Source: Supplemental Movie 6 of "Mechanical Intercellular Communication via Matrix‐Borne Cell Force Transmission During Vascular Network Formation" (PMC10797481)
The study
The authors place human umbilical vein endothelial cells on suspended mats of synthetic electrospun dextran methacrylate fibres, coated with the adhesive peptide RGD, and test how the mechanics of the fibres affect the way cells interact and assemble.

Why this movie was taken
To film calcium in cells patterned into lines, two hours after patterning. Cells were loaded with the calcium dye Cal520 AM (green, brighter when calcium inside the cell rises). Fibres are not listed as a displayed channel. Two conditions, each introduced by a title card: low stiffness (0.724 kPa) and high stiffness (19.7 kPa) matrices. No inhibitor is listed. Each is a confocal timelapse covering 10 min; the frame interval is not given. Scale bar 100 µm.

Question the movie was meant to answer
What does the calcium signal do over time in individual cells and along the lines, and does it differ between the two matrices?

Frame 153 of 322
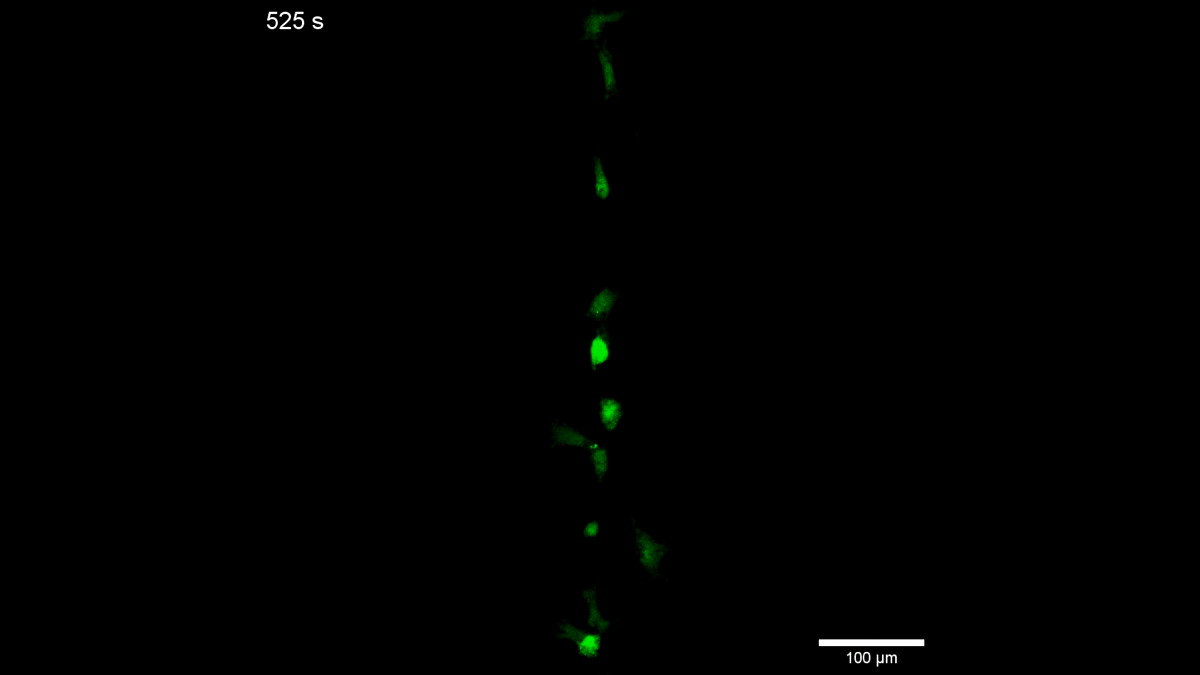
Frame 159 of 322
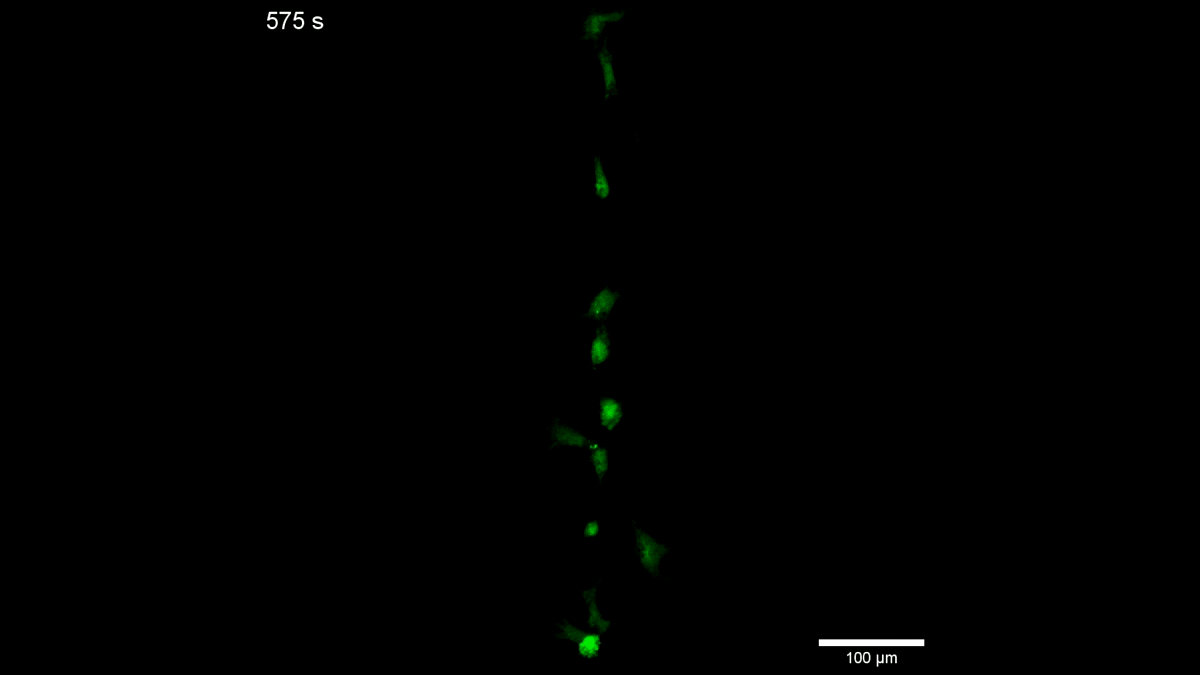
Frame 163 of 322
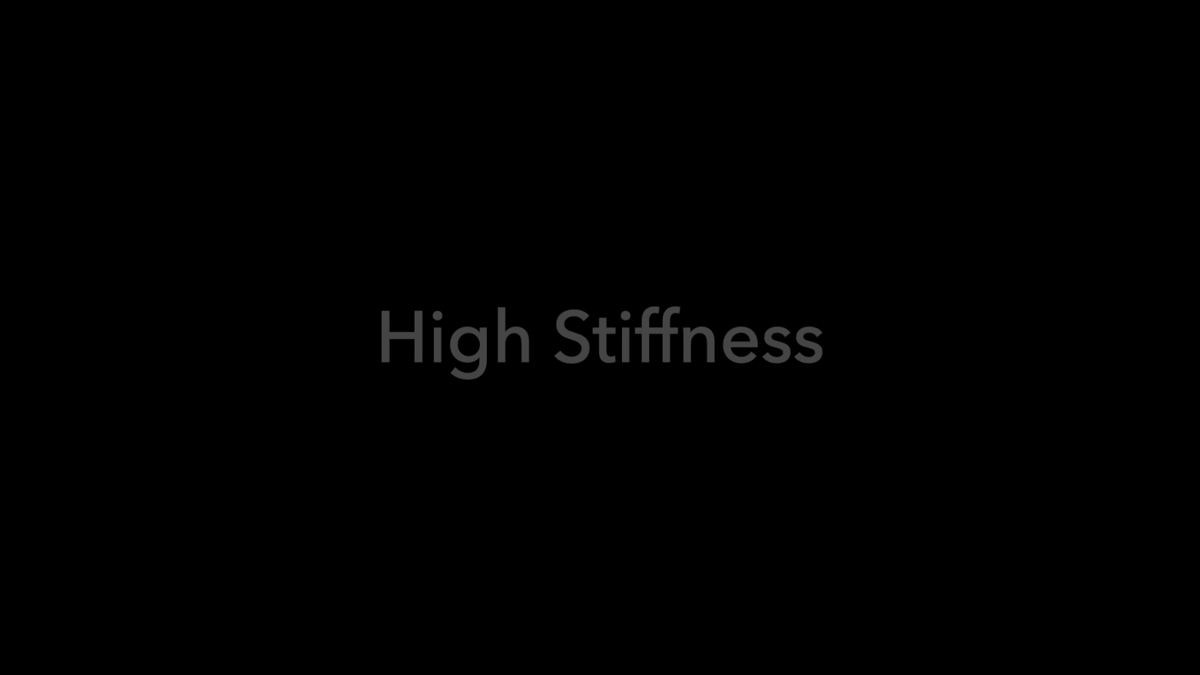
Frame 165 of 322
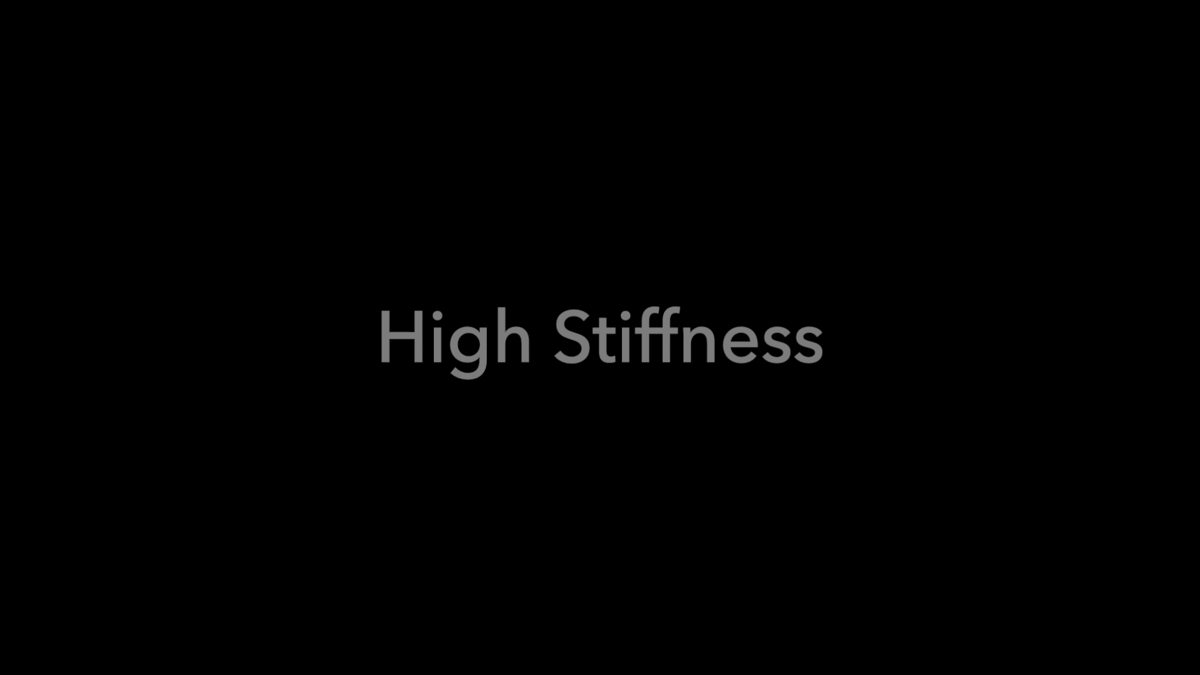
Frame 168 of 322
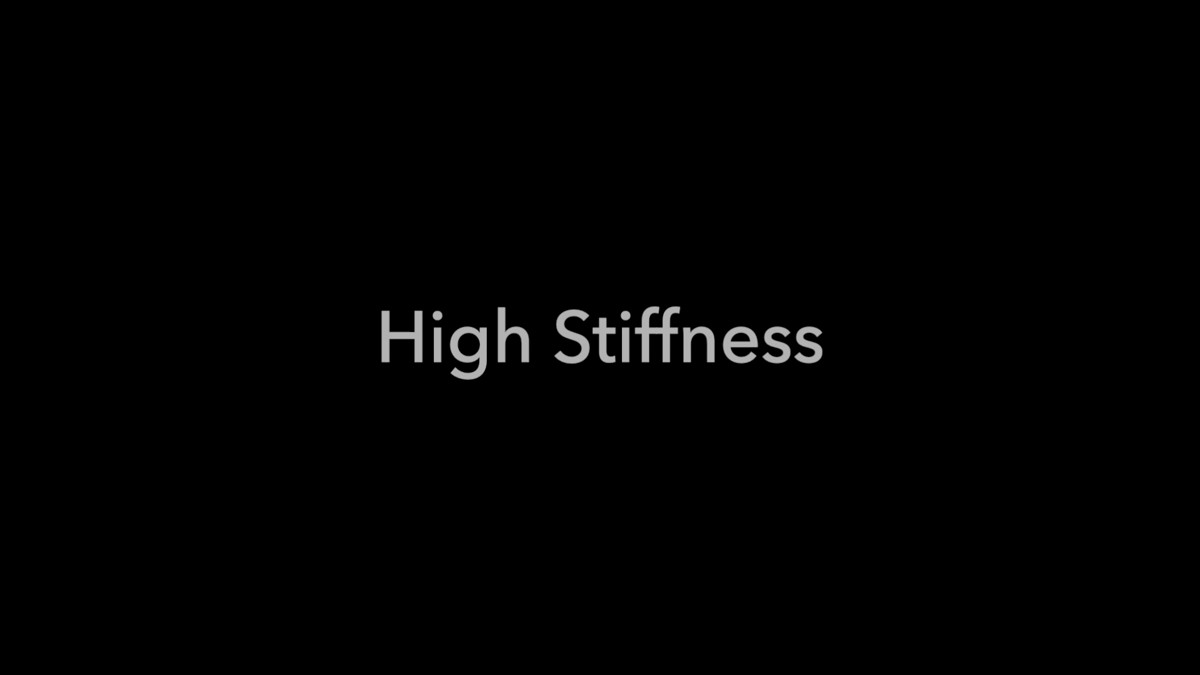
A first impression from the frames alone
A contact remodels before the one strong transient the partner does not share. Seen: up to 380 s the upper midline cell is a continuous elongated body reaching its upper neighbour. By 440 s its bright body is shorter and sits farther down the line, leaving a faint, loop-like upper part. It keeps this shape at 500 s and during the 525 s transient. My notes record this pair rising together near 15–25 s and 165–175 s, but the upper neighbour stays flat at 525 s. Inference: the cell partly retracted from the contact, and weaker gap-junction or mechanical contact could explain the lost joint firing. The earlier notes called the joint firing 'not obligatory' without linking it to this change. It is one pair and one missed event, and the partner could simply have been refractory.

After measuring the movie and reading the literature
A flickering patch mimics a retracting cell contact
A blood-vessel cell that seemed to shorten before firing alone had mostly not changed shape: a dim patch between it and its neighbour, perhaps a third cell, twice lit up by itself and faded, making the cell look longer and then shorter, although a gap change of about two micrometres cannot be excluded.

What cannot be tested comes first. This is one cell pair, with three firings of the lower cell (B) and one not shared by its upper neighbour (A). There is no membrane, nuclear or junction marker. Whether a weaker contact causes lone firing is therefore untested.

The firing pattern is confirmed. A precedes B by one frame in 2 of 3 B events; at 525 s B fires and A is flat.

The reported shortening is mainly a misreading. Between A and B, and along B's right edge, lies a dim patch, M, with its own calcium events. The long body that the reader took as the starting shape appears in two bouts, near 375 and 480 s. In 2 of 2, M rises (3.8 and 2.8-fold) while B stays flat (0.97-1.03); the blob's upper edge jumps up and returns each time. The short shape also precedes the first bout. Of M's three clear events, two leave B flat; in the third, at 25-40 s, M and B rise together, and this is not spillover.

One measurement goes against me. The faint gap between A and M is narrower in 3 of 4 joint-event frames than at the lone event, and at matched M brightness it is up to 2 µm wider late in the movie. M is partly lit at the joint events, which would narrow the apparent gap, and an equal gap is present at 75-90 s, before the second joint event. A small contact loss is still not excluded. A and B also drift apart by about 4 µm, gradually. A fired without B at 230 s, before the alleged change, though B may have been refractory.

M is most likely a third, thin cell (inferred, about two in three). A lamella of B is the main alternative.

In the source paper, Fig 4I-J very probably plots these same three cells as its example of a calcium wave; the plot ends at about 3.5 min and does not label M. Fig 4F seems to show the wedge cell for the full 10 min, but not A, B or M. The events that break the sequence are thus not plotted for this group. I could not recompute the pooled analysis in Figs 4K and S9, and this example does not bear on it.

Movie S7 has one comparable optical illusion, in one of three segments. The nearest other work opened, PMC3531288, already reports limited and variable calcium spread along HUVEC chains. Nothing biologically new remains; contact remodelling as a cause of lost joint firing is not supported.

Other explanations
R1 A real small retraction lowered coupling (about 10%). For: about 4 µm slow drift; up to 2 µm wider faint gap after about 400 s at matched M brightness; narrower gap in 3 of 4 joint frames. Against: same gap at 75-90 s, before the second joint event; A alone at 230 s; no step in body position.
R2 M is a lamella of B with separate calcium (about 20%). For: abuts B; clearly rises with it in 1 of 3 B events, weakly in another. Against: 2 of 3 clear M events leave B flat, and 1 of 3 B events leaves M flat, over several frames.
R3 M belongs to A (about 5%). For: A rises slightly (1.15x) with M at 375 s. Against: A at 230 s leaves M at 1.00-1.06; M at 480 s leaves A at 1.01-1.06.
R4 A refractory at 525 s (about 10%; concerns firing only). Against: it had been quiet since a weak 375 s event, longer than its own 65 s gap.
R5 Co-firing by chance or shared input (open). 4 of 72 circular shifts, identity included, match the 2 of 3 hits; cell 1, A, B and a lower cell all rise within 15-25 s.
R6 M relays between A and B (open, weak). For: M up in 2 of 2 joint events, flat in the lone one. Against: M peaks after B at 25-40 s, starts before A at 150 s, and 2 of 3 clear M events have no B.
R7 Focus or splice: no abrupt whole-field change; A keeps its outline.

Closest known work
Nearest: PMC10797481 (opened), same cells in Fig 4I-J; the later uncoupled events and M are not shown there.
PMC3531288 (passages opened): HUVEC chains, mechanically triggered gap-junction waves, limited to about 4.7 cells, refractory stage, variable delay of about 1.8 s per cell. Differs: stimulated; the lag here is about one 8 s frame.
PMC4873241 (passages opened): histamine-driven oscillations in HUVEC networks depend on gap-junction-coupled neighbours. Differs: agonist; no retraction.
PMC5661356, PMC5871355, PMC8149687 (abstracts only): overlap or movement mixing calcium signals.
Left as new: nothing biological; only a caution about this movie.

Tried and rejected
My first draft said the gap was unchanged at the joint events and so met the reader's refutation criterion. The gap-width test supports that in 1 of 4 joint frames plus quiet frames at 75-90 s, and goes against it in 3 of 4, so the claim is withdrawn. Spillover of B into M tested: predicted negative, rejected. Two-cluster test on blobs in five segments was noise-driven and not used. First M region overlapped B and was replaced. Circular shifts: three B events are too few. No clear equivalent in the high-stiffness or GSK205 crops viewed.

